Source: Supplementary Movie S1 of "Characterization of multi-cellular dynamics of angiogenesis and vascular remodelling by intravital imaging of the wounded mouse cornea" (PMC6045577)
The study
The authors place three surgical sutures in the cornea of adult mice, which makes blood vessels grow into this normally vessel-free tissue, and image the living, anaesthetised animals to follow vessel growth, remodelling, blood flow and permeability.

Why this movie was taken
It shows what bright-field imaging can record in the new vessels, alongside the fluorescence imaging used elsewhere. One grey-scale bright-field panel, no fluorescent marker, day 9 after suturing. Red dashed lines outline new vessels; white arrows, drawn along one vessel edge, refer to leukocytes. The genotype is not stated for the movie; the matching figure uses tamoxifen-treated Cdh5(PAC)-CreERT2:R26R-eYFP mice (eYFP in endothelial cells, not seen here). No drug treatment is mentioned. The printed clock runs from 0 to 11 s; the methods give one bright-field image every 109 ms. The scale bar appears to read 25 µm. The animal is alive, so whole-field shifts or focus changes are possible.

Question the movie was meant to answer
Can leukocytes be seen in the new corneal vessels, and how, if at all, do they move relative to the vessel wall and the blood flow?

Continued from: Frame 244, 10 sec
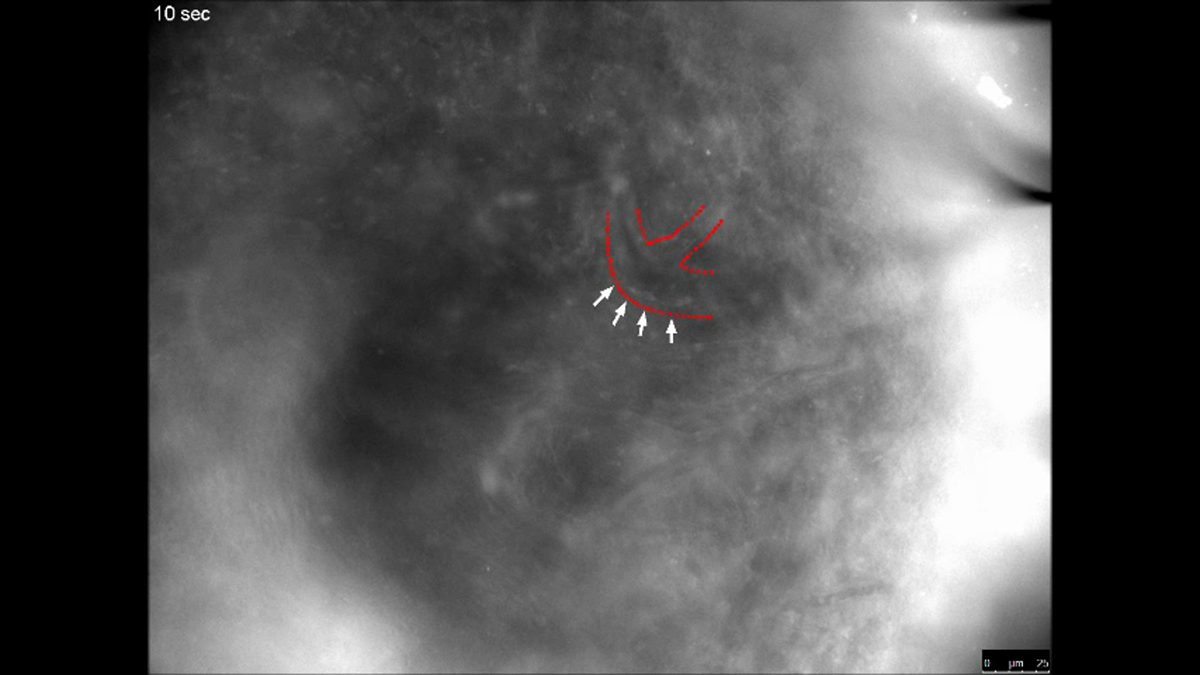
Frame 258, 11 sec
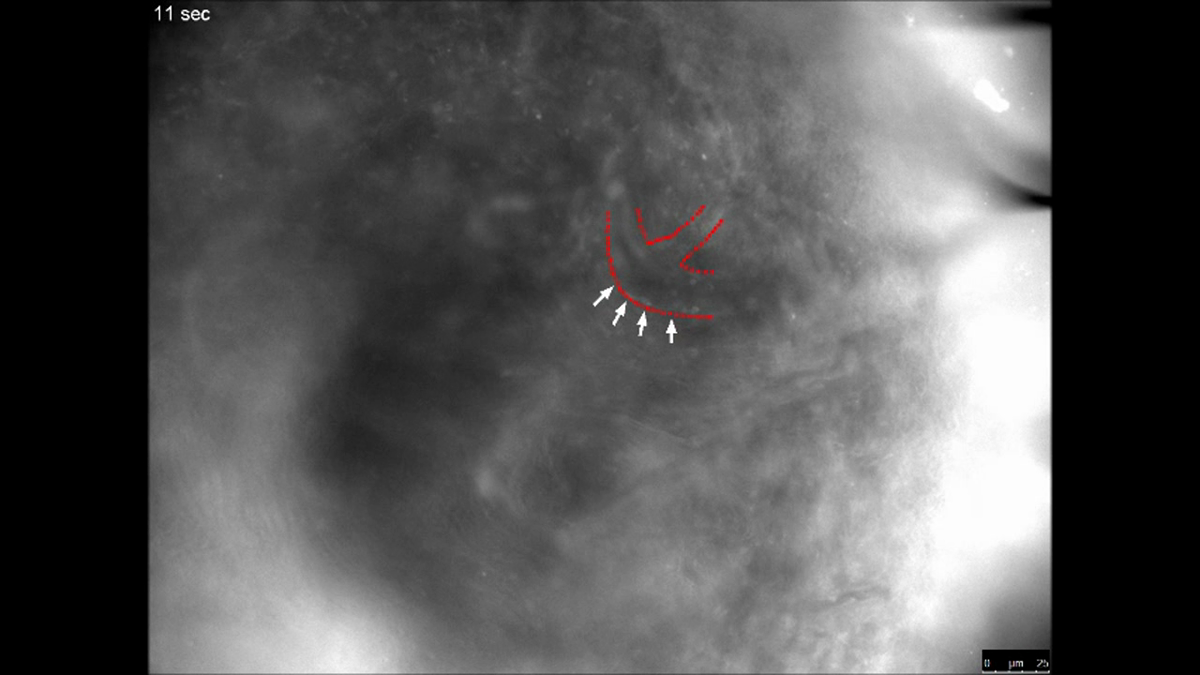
Two spots now roll apart beyond the fourth arrow, so the body that drew out is more likely two leukocytes than one. Each gains roughly 4 to 6 µm along the endothelium in about 0.6 s, with the leading one farther down the limb and the trailing one fainter. Their common path until now prevents me from saying which was followed down from the first arrow. The stroma slips back by about 2 µm, mostly early, so most of the advance is the cells' own.

The elongated body near the second and third arrows follows the tissue and dims with focus, as an arrested cell or wall structure would. A separate small body nearer the middle of the lumen drifts the same way at about 3 µm/s. All these movements lead away from the descending limb. The lumen's flicker suggests faster blood around them, but no red-cell stream is resolved, so the two speeds cannot be compared directly.

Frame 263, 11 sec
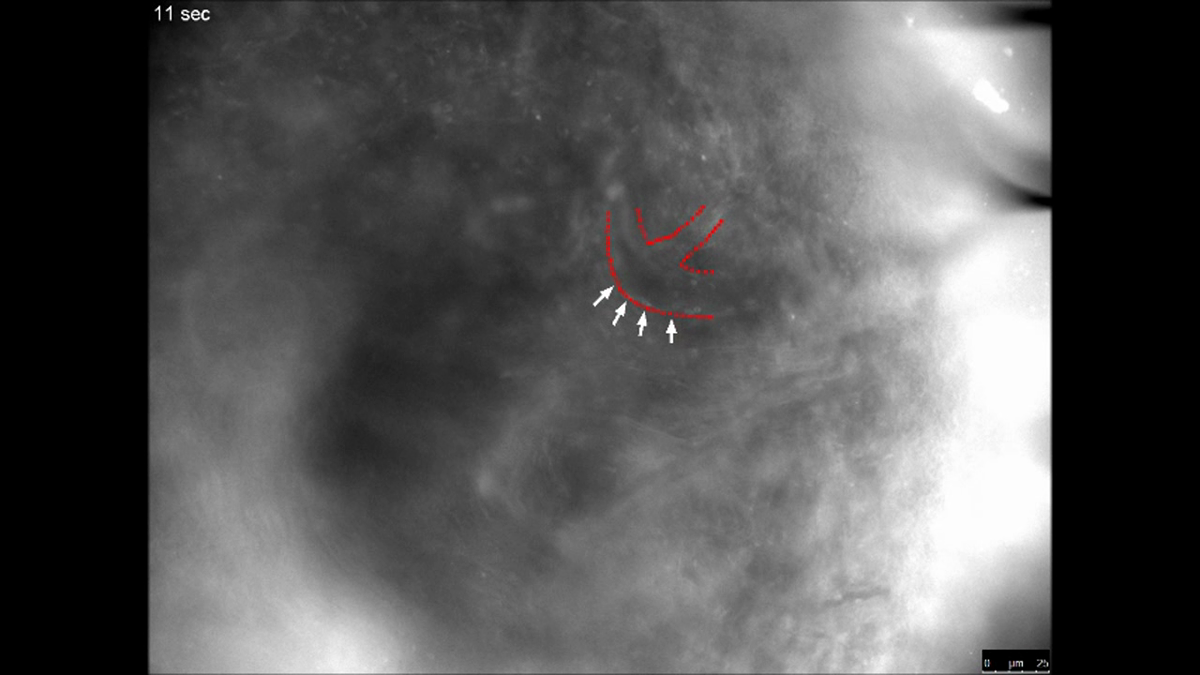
The leading leukocyte probably continues its slow roll as the movie ends, though this last fragment lasts only about a fifth of a second. It gains under 1 µm along the wall beyond the fourth arrow, in the same direction as before, while the limb's pale cap and nearby stroma slip by less than 0.5 µm. So small a step could not show rolling by itself; it matters only because it extends a track already followed for many micrometres.

The smaller body nearer the middle of the lumen also shifts slightly the same way, while pale material by the third arrow stays with the tissue. The marked endothelium thus holds both rolling and stationary bodies. The vessel's dark core and paler margins remain visible, yet individual red cells are not resolved. The cells' speed is therefore measured against the wall, not against the blood.

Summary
In response to sutures, the normally avascular cornea grows vessels from the limbus; by day 9 one forms the outlined junction. After allowing for tissue movement, small pale bodies, probably leukocytes or their refractile parts, roll slowly along the outer endothelium. One was followed from the descending limb at 0 s to just past the fourth arrow at about 10.5 s, averaging about 3 µm/s. It slowed to about 1.5 µm/s between the first two arrows, nearly halted just before the second at 6 s, then quickened to 5–7 µm/s. A second, ahead of it, averaged about 4 µm/s from 3 to 10 s. Another body near the second arrow stayed in place and may be arrested or part of the wall.

Other bodies leave the junction by the side limb and by the limb beyond the fourth arrow, at about 3–10 µm/s. The cornea meanwhile makes seven quick strokes, each followed by slower recovery, about 1.5 s apart (near 40 per minute). Breathing is the likely cause.

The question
Largely yes. Leukocytes are probably visible and roll along the wall from the first arrow toward the fourth, with changes of pace and one near halt. They are much faster than crawling monocytes (PMC8485030) and near the slow-rolling range seen on E-selectin with ICAM-1 (PMC5098908). The authors' caption also calls them rolling leukocytes moving along the blood flow. The frames support that direction indirectly: slow bodies leave the descending limb for both other limbs. Single red cells are not resolved. Image-to-image flicker confined to the lumen suggests perfusion faster than the rolling cells, but gives no flow speed. Lengths assume the scale label reads 25 µm. Cell type and selectin or integrin involvement are inferred, since nothing is labelled.

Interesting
First, both cells were faster beyond the third arrow than between the first two. Shear may rise, or adhesion weaken, toward the limb they enter. Two cells are few, so confidence is moderate. Labelled plasma with E-selectin and P-selectin staining would test it.

Second, the strokes displace the cornea by 4–6 µm without shaking the cells off. Their speed was not consistently higher or lower just after a stroke than in quiet spells, so I see no link between breathing and rolling. More cells with recorded respiration would test for a weak one.

Third, flicker like that in the outlined lumen also traces unoutlined branches beside the descending limb and part of the pale curved border below the junction. That border is therefore probably a perfused vessel loop, not only disturbed collagen. Endothelial eYFP with labelled plasma would settle it.

